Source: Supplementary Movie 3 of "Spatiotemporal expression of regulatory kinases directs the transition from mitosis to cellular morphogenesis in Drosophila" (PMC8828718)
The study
The authors use mutants and live imaging to ask how the body wall muscles of the Drosophila embryo acquire their shapes. Nascent myotubes are immature, post-mitotic muscle precursors that extend projections to connect with tendon precursors.

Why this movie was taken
It examines the gene tumbleweed (tum), which encodes a GTPase activating protein also known from cytokinesis. Left panel: wild type (wt). Right panel: tumDH15 mutant. Living embryos are filmed from Stage 12. Green is eGFP driven by slou.Gal4, which is active in the founder cells of five muscles (DT1, LO1, VA1, VA3, VT1), so other green cells may be in view. The dashed outline presumably marks the LO1 (longitudinal oblique 1) myotube being followed; the meaning of the white arrows is not stated. The clock runs from 00:00 to 04:20, most likely hours:minutes. The scale bar length and the panel orientation are not stated.

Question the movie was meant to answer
How do the shape, direction of extension and end positions of the LO1 myotube change over time in wild-type and tum mutant embryos, and do the two differ?

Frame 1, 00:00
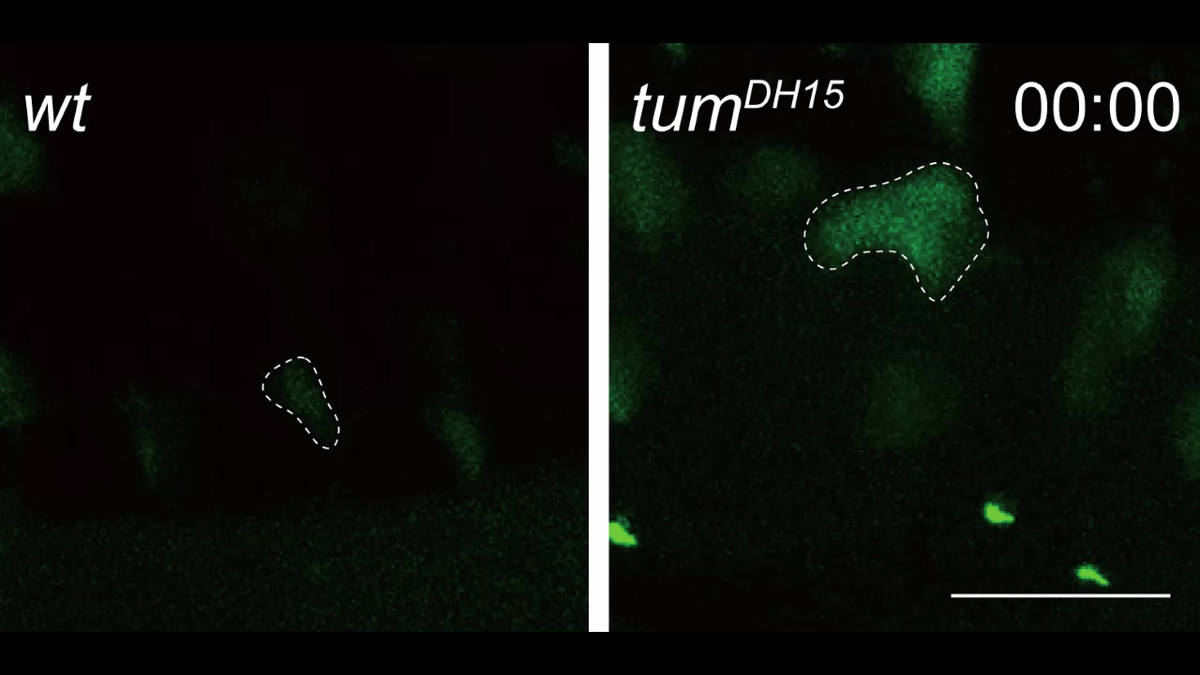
The body wall muscles of the fly embryo are being laid out segment by segment. Each begins as a post-mitotic founder cell that becomes a myotube, extends two ends toward tendon precursors in the epidermis, and fuses with myoblasts to become multinucleate. In LO1, earlier live imaging found that the ends reach their attachment sites before fusion begins (PMC11417883), so early shape is mostly the work of a single founder cell. Directed elongation depends on attractive cues and on organised actin and microtubules. Tum is the RacGAP of centralspindlin, which, with the kinesin Pavarotti, bundles microtubules and directs RhoA activity at the division plane. Tum and Pavarotti also reorganise microtubules in post-mitotic myotubes (PMC11417883), so losing Tum could disturb guidance directly, or indirectly through failed progenitor divisions.

At this starting point neither LO1 cell spans toward two clear attachment sites. The wild-type cell is a short wedge, tapered at one end. Two similar faint cells flank it, one on each side; they probably belong to another slou-positive muscle repeated in adjacent segments. LO1's weak eGFP suggests that slou.Gal4-driven reporter has only begun to accumulate. The mutant cell is brighter, much larger and three-cornered, without one dominant axis. Failed cytokinesis could explain that bulk, but so could slightly later staging, overlapping cells, or different magnification if the scale bar applies only to that panel. One frame cannot show a guidance defect; that needs the direction of each end over time.

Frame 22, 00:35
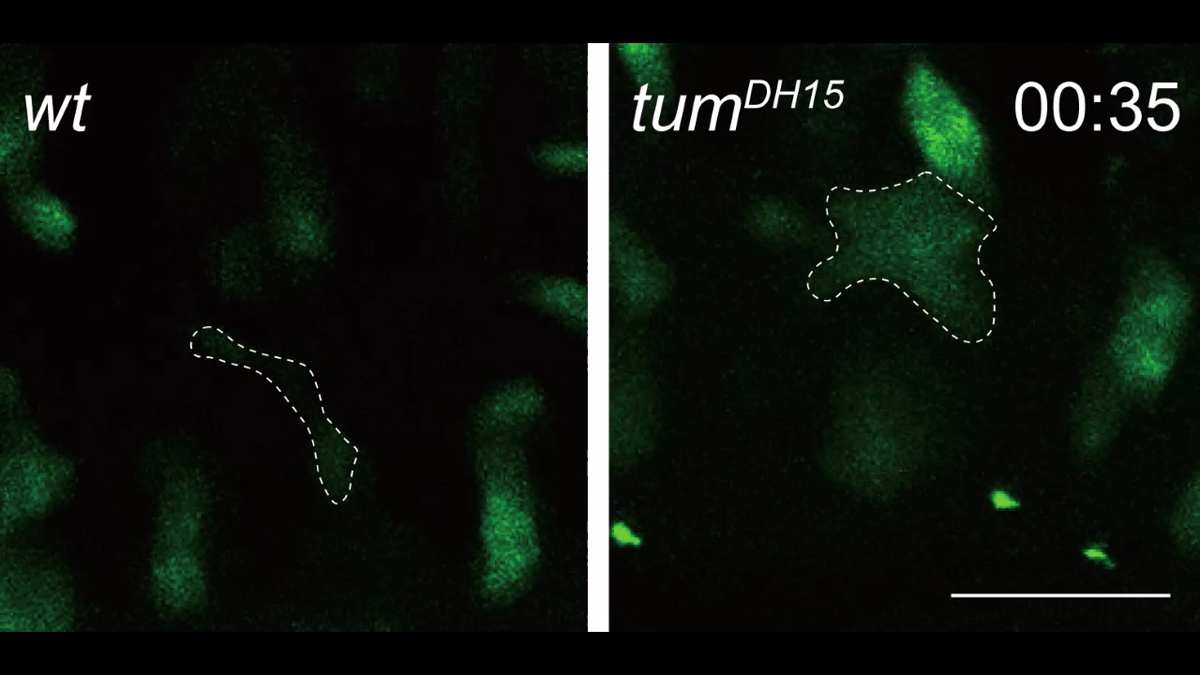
The wild-type LO1 myotube has polarised and begun bipolar elongation. For about 15 minutes it stayed short and kept changing outline. One end then pushed out sideways, and by 00:30 it had become a slender process, while the opposite end also advanced. At 00:25 faint eGFP already lies beyond the drawn tip at that opposite end, so it may have been extending before the outline shows it. The cell now spans a little over twice its starting length along a bent oblique path, consistent with two leading ends steering toward different tendon precursors, which are unlabelled here.

The tum mutant LO1 is active too, but its protrusive activity is not resolved into two ends. It has spread across its short axis and gone from three corners to about five blunt lobes, gaining only about 15% in span. One possibility is that without Tum, microtubules or Rho-family signalling fail to restrict growth to two poles; extra nuclei from failed divisions or later staging remain alternatives.

Neither LO1 cell brightens overall while several neighbours do, perhaps because each spreads a limited amount of reporter over a longer or flatter cell, or because of focal depth. Dilution by fusing unlabelled myoblasts is less likely, since LO1 has been reported to elongate before it fuses (PMC11417883). The wild-type shape therefore rests heavily on the drawn outline.

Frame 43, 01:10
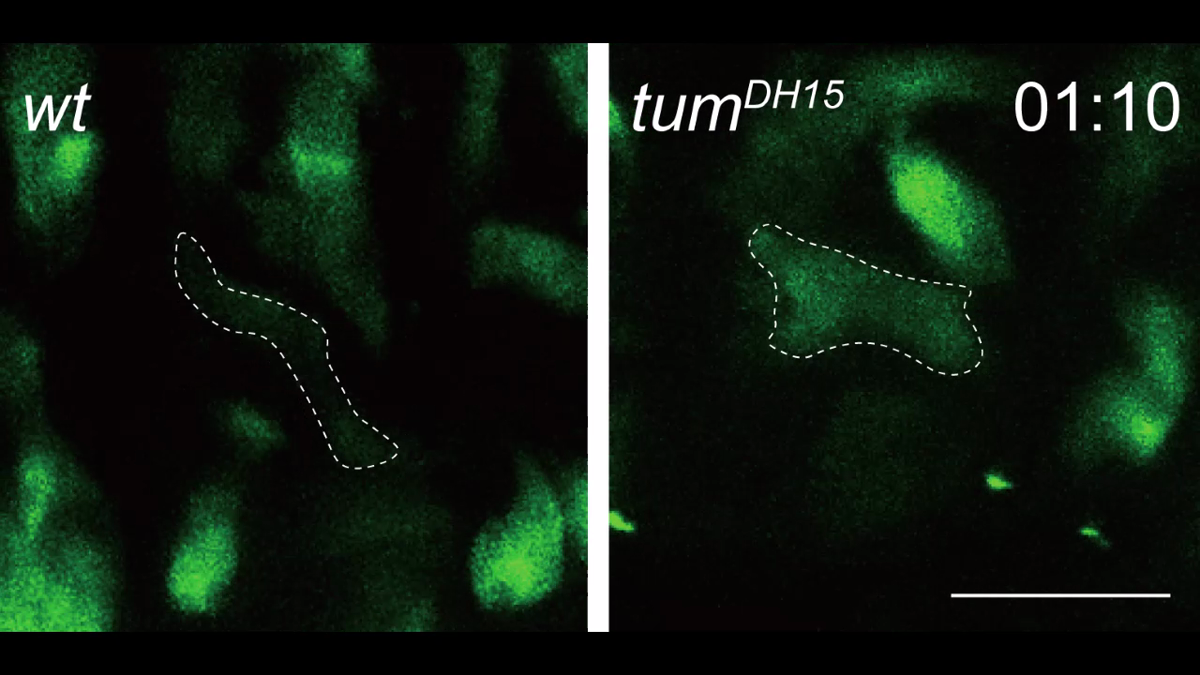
The wild-type LO1 myotube keeps elongating at both ends, gaining roughly 40% in end-to-end span. The end that first pushed out sideways advances and turns outward. The opposite end spreads into a small foot turned sideways by 01:00 to 01:05. The outline of that end is shorter at 00:50 and especially at 00:55, but a faint eGFP patch stays in place just beyond the shortened line and is enclosed again at 01:00. A true retraction is therefore not shown; the end more probably remained extended but hard to separate from a dim labelled cell beneath it. Turning of the two ends would fit leading edges responding to guidance cues and rebuilding actin and microtubules along a new heading; none of these is labelled.

The tum mutant LO1 has now gained a long axis. It withdraws the lobe facing its bright neighbour by 00:50, then narrows and lengthens, overshooting at about 01:00 before shortening to a net gain of about a fifth. My earlier idea that growth is not restricted to two poles therefore needs softening: bipolarity is delayed or imperfect, not absent. Each end remains broad with two corners, so one possibility is that losing Tum leaves protrusions competing within each end. Excess cell bulk remains an alternative, and unknown panel orientation prevents judging whether its axis is misdirected.

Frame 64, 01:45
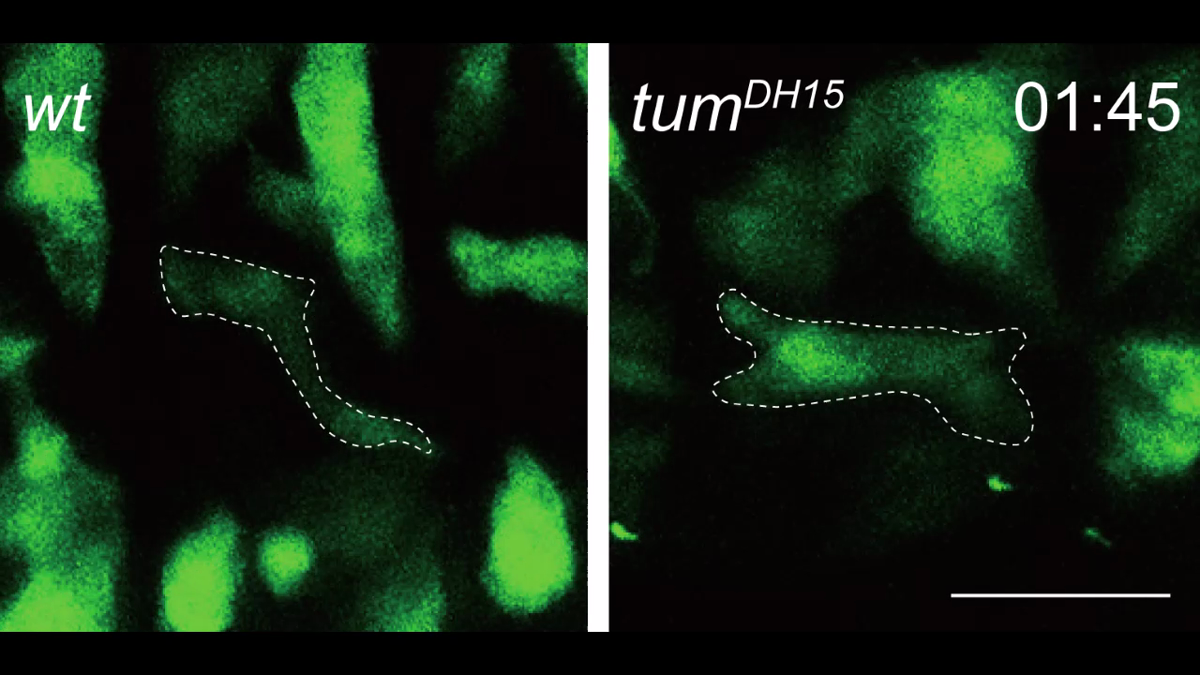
The tum mutant LO1 myotube is now elongating well, so extension itself does not depend strictly on Tum in this cell; what differs is how its ends are organised. Its long axis grows by roughly a third, but one end has split into two prongs by 01:20, with a dark notch between them in the eGFP, and keeps both through 01:45. The opposite end is drawn as forked by 01:40, less securely: eGFP fills its lower branch, whereas the upper prong is very faint and lies against the dim tapering tail of the dorsal neighbour. Persistent prongs at the first end strengthen the idea of competing protrusions, perhaps because microtubules or Rho-family signalling are not focused on one leading edge. eGFP concentrates in the cell body beside that first fork, probably thicker cytoplasm, possibly around clustered nuclei. The sudden expansion of a neighbour after 01:30 suggests a focal shift, so brightness is weak evidence.

The wild-type LO1 gains only about a tenth in span. One end swings outward by 01:20 and then holds that heading as a single tapered tip, consistent with settled guidance. Its other end broadens and becomes blunt without forking, so breadth alone does not distinguish the genotypes. No attachment is demonstrated.

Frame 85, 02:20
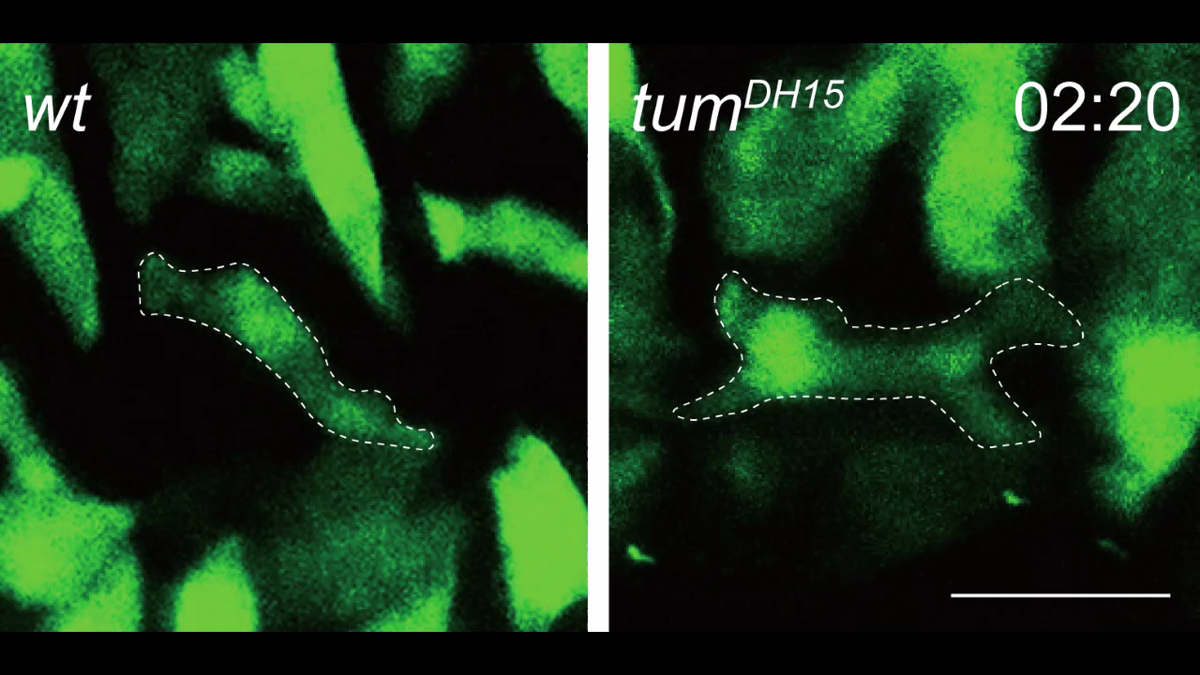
The wild-type LO1 myotube is now aligning its body with a path already chosen rather than lengthening much: its span grows only a few percent. The sharp bend between its two ends relaxes into a smoother oblique course, and eGFP gathers into two swellings along the cell, probably thicker cytoplasm, possibly around nuclei. Each end keeps one main direction, apart from small bumps near the tapered tip. Tension between anchored ends could straighten it, but attachment is not shown.

The tum mutant LO1 keeps both prongs beside the bright cell body, and the lower one sharpens and lengthens clearly. At the opposite end, the outline draws a thin upper prong at 01:50, none at 01:55 and a broad lobe from 02:10. The faint eGFP there hardly changes over that time and is continuous with the tail of the dorsal neighbour, so this need not be a protrusion that shot out, vanished and re-formed. Only from about 02:15 to 02:20 does that upper branch brighten, together with the junction where it joins LO1, so this fork becomes convincing late in the interval. The diagonal free of that branch lengthens only about 5%. Two prongs per end would fit failure to suppress a rival leading edge, perhaps through poorly focused microtubules; a neighbouring labelled cell overlapping or joining LO1 here is another possibility.

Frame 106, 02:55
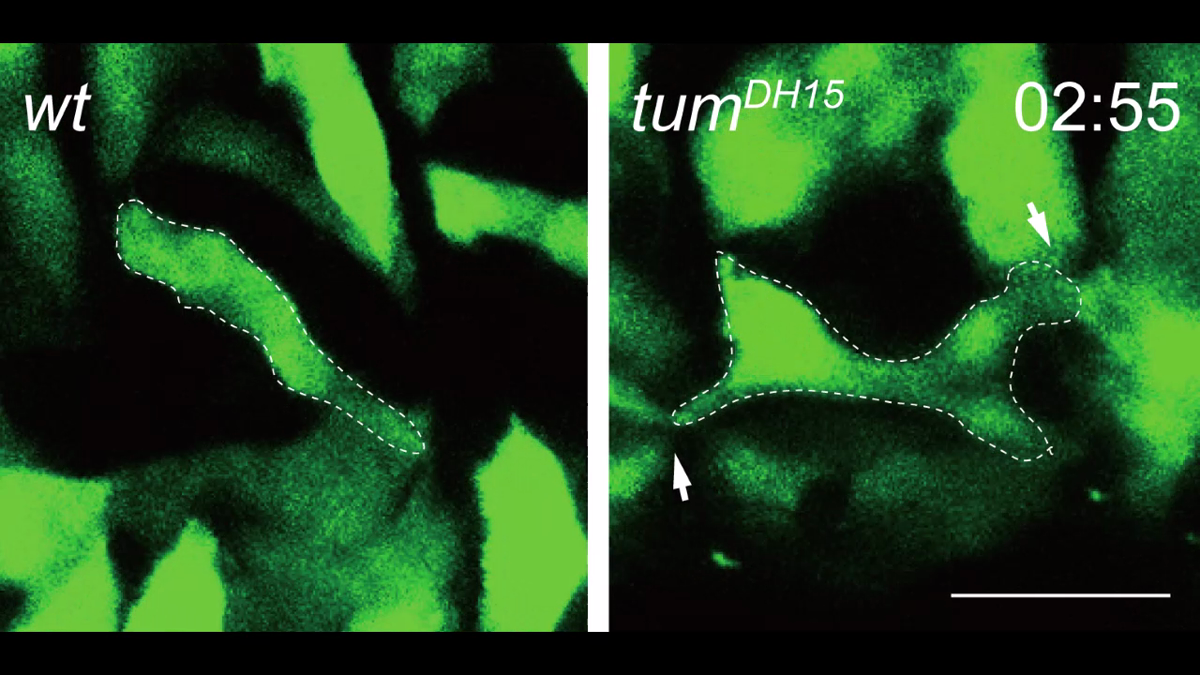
The tum mutant LO1 myotube keeps both ends forked, so it now holds four prongs where the wild-type cell has two ends. Growth is modest and uneven: since 02:20 one diagonal gains about 3%, the other about 10%. The upper branch of the fork away from the bright cell body, faint at first, is now well filled, and the two branches diverge. A small eGFP swelling appears in the upper branch by 02:35 and in the lower by about 02:50. These may be pockets of thicker cytoplasm or nuclei entering each branch, which would fit reports that nuclei accompany LO1's growing ends (PMC11417883). The lower near prong now meets a thin labelled strand from a neighbouring cell, perhaps at a shared attachment site. From 02:35, arrows mark one prong at each end; if the panels share an orientation, these lie on the diagonal opposite to the wild-type path, so they may be the misdirected pair. Sustained growth of rival leading edges would fit unfocused microtubules or Rho-family signalling, though excess cell bulk is not excluded.

The wild-type LO1 lengthens again by about an eighth and turns steeper, both ends remaining single. Between 02:40 and 02:50, eGFP fills its formerly dim blunt end, probably cytoplasm or nuclei spreading outward, although neighbours change too, so a focal shift may contribute. Attachment remains undemonstrated in either genotype.

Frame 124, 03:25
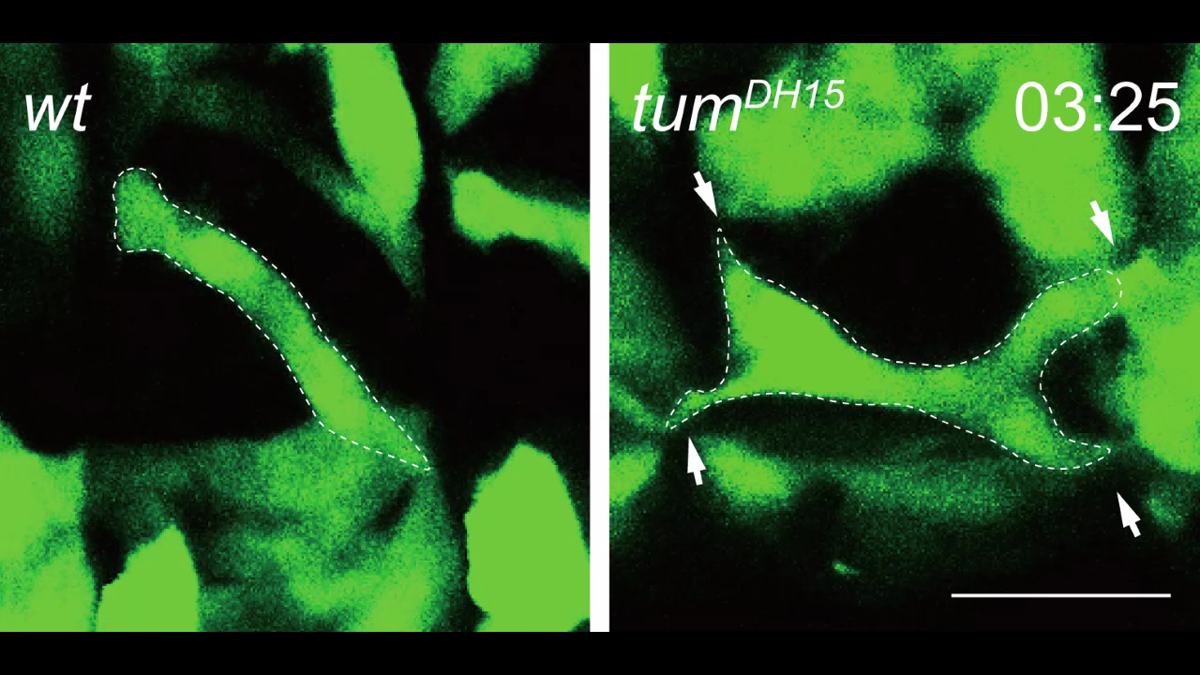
The tum mutant LO1 myotube has resumed lengthening by extending its existing prongs rather than choosing between them: both diagonals of the four-pronged cell grow by roughly 10-15%. Beyond the far fork, the upper branch tapers by 03:10, then broadens again, but it runs into a bright neighbour and its true end cannot be seen. Its partner shortens at 03:05, then re-extends and hooks outward by 03:25. The lower near prong still ends where a neighbouring cell's labelled strand meets it. No prong is lost, so rival leading edges still coexist at each end, consistent with poorly focused microtubules or Rho-family signalling. eGFP increasingly fills the far fork, probably as cytoplasm spreads from the cell body, though brightening neighbours leave a focal shift possible. Arrows mark all four prongs from 03:00, so they no longer single out one pair, although the pair marked first still lies off the wild-type path if the panels share an orientation.

The wild-type LO1 gains about a tenth in span and becomes slimmer and smoother, with one tip per end. Its tapered tip sharpens while the blunt end reshapes, so it is still adjusting. Contact with tendon precursors cannot be judged in either genotype.

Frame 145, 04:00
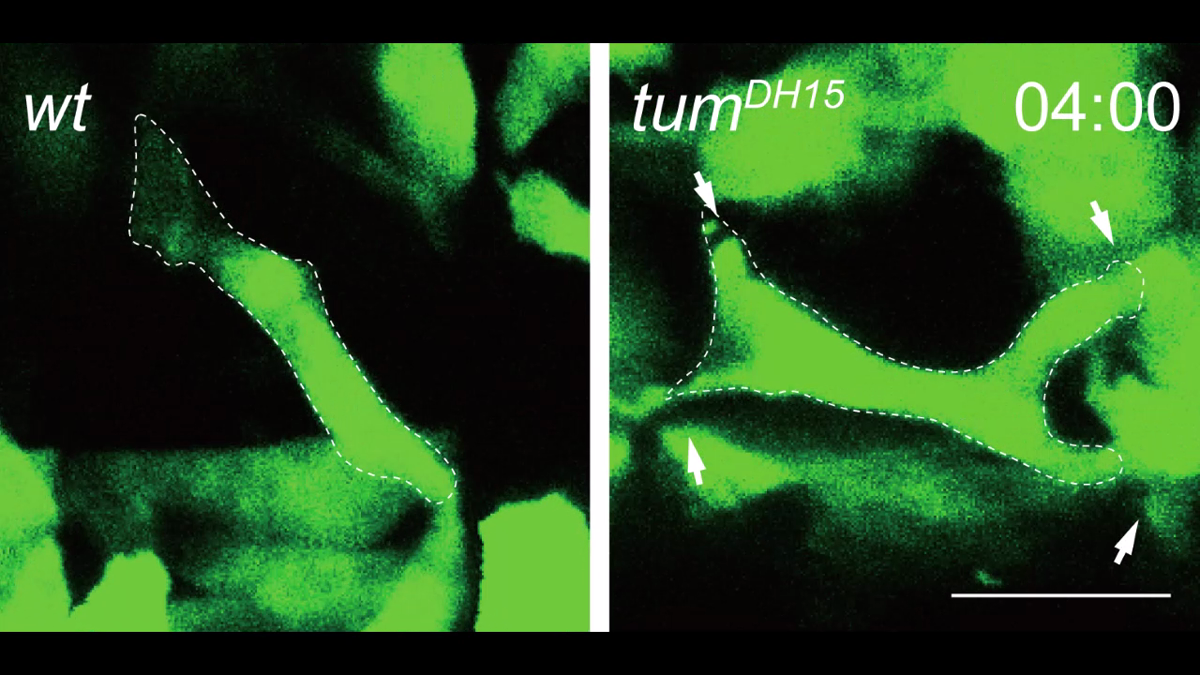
The wild-type LO1 myotube keeps elongating, mostly by its blunt end. From about 03:35 that end advances outward nearly twice as far as the other, and overall span rises by about 15%. The extending foot stays single but dims sharply from 03:45, while eGFP concentrates in the adjoining body, which bulges by 03:45 and rounds up by 03:50. The muscles dorsal to it and beside it fade over the same minutes, whereas the LO1 body and the ventral cells do not, so the foot is most probably tilting out of the focal plane. A thin leading sheet ahead of nucleus-rich cytoplasm could contribute; in the companion wild-type recording with labelled nuclei, the brightest nucleus sits just behind this foot and others gather beside it late. The opposite tip, sharp at 03:25, is broad and rounded by 04:00. Ends often broaden on meeting tendon cells, but continued outlining changes and the absence of a tendon marker leave attachment unproven.

The tum mutant LO1 gains only about 3-10% along its diagonals and keeps all four prongs, now largely filled with eGFP. One near prong ends in a separate bead beyond a rounded core; the other loses its small terminal hook. The rival ends therefore look increasingly consolidated rather than exploratory, consistent with Tum being needed to select one leading edge per end.

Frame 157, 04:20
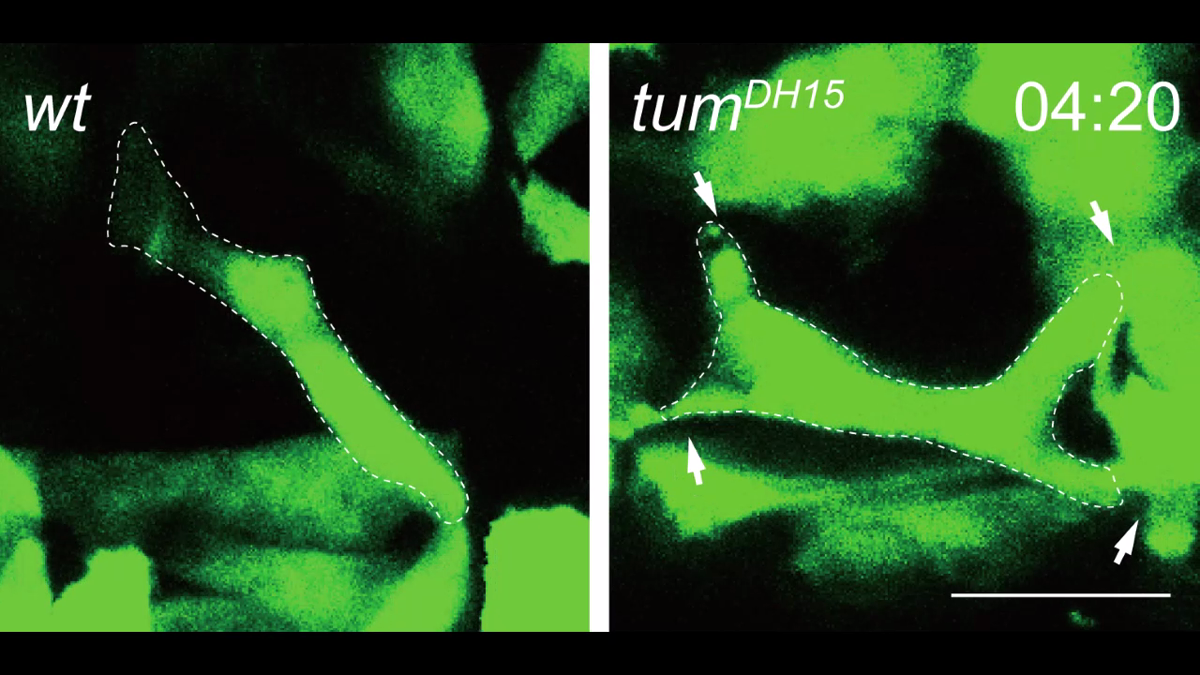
The tum mutant LO1 myotube ends the movie as a four-pronged cell, with neither pair of rival ends resolved into one. Its diagonals change by only a few percent, with no consistent gain. All four prongs persist: the upper far branch swings steeper and stays thick, and one near prong keeps its beaded, necked tip. The other near prong seems to lengthen at 04:10 and then shorten, but it abuts a labelled neighbour, so its true end is uncertain. Both far branches likewise run into saturated labelled tissue, where only the outline separates the cells.

The wild-type LO1 still creeps along its single oblique axis, gaining about 5% mainly at the end opposite the dim foot. The foot and the muscles dorsal to it stay dim together, as a continued focal tilt would produce. The opposite tip narrows again and slides forward along its neighbour, which weakens my suggestion that its broadening at 04:00 marked tendon contact.

Over the movie, both cells elongate, but only the wild type keeps one leading end, though sometimes a broad one, per pole. Tum therefore seems to restrict where myotubes grow, plausibly through microtubules or Rho-family signalling. One cell per genotype cannot exclude failed cytokinesis, and attachment sites were never labelled.

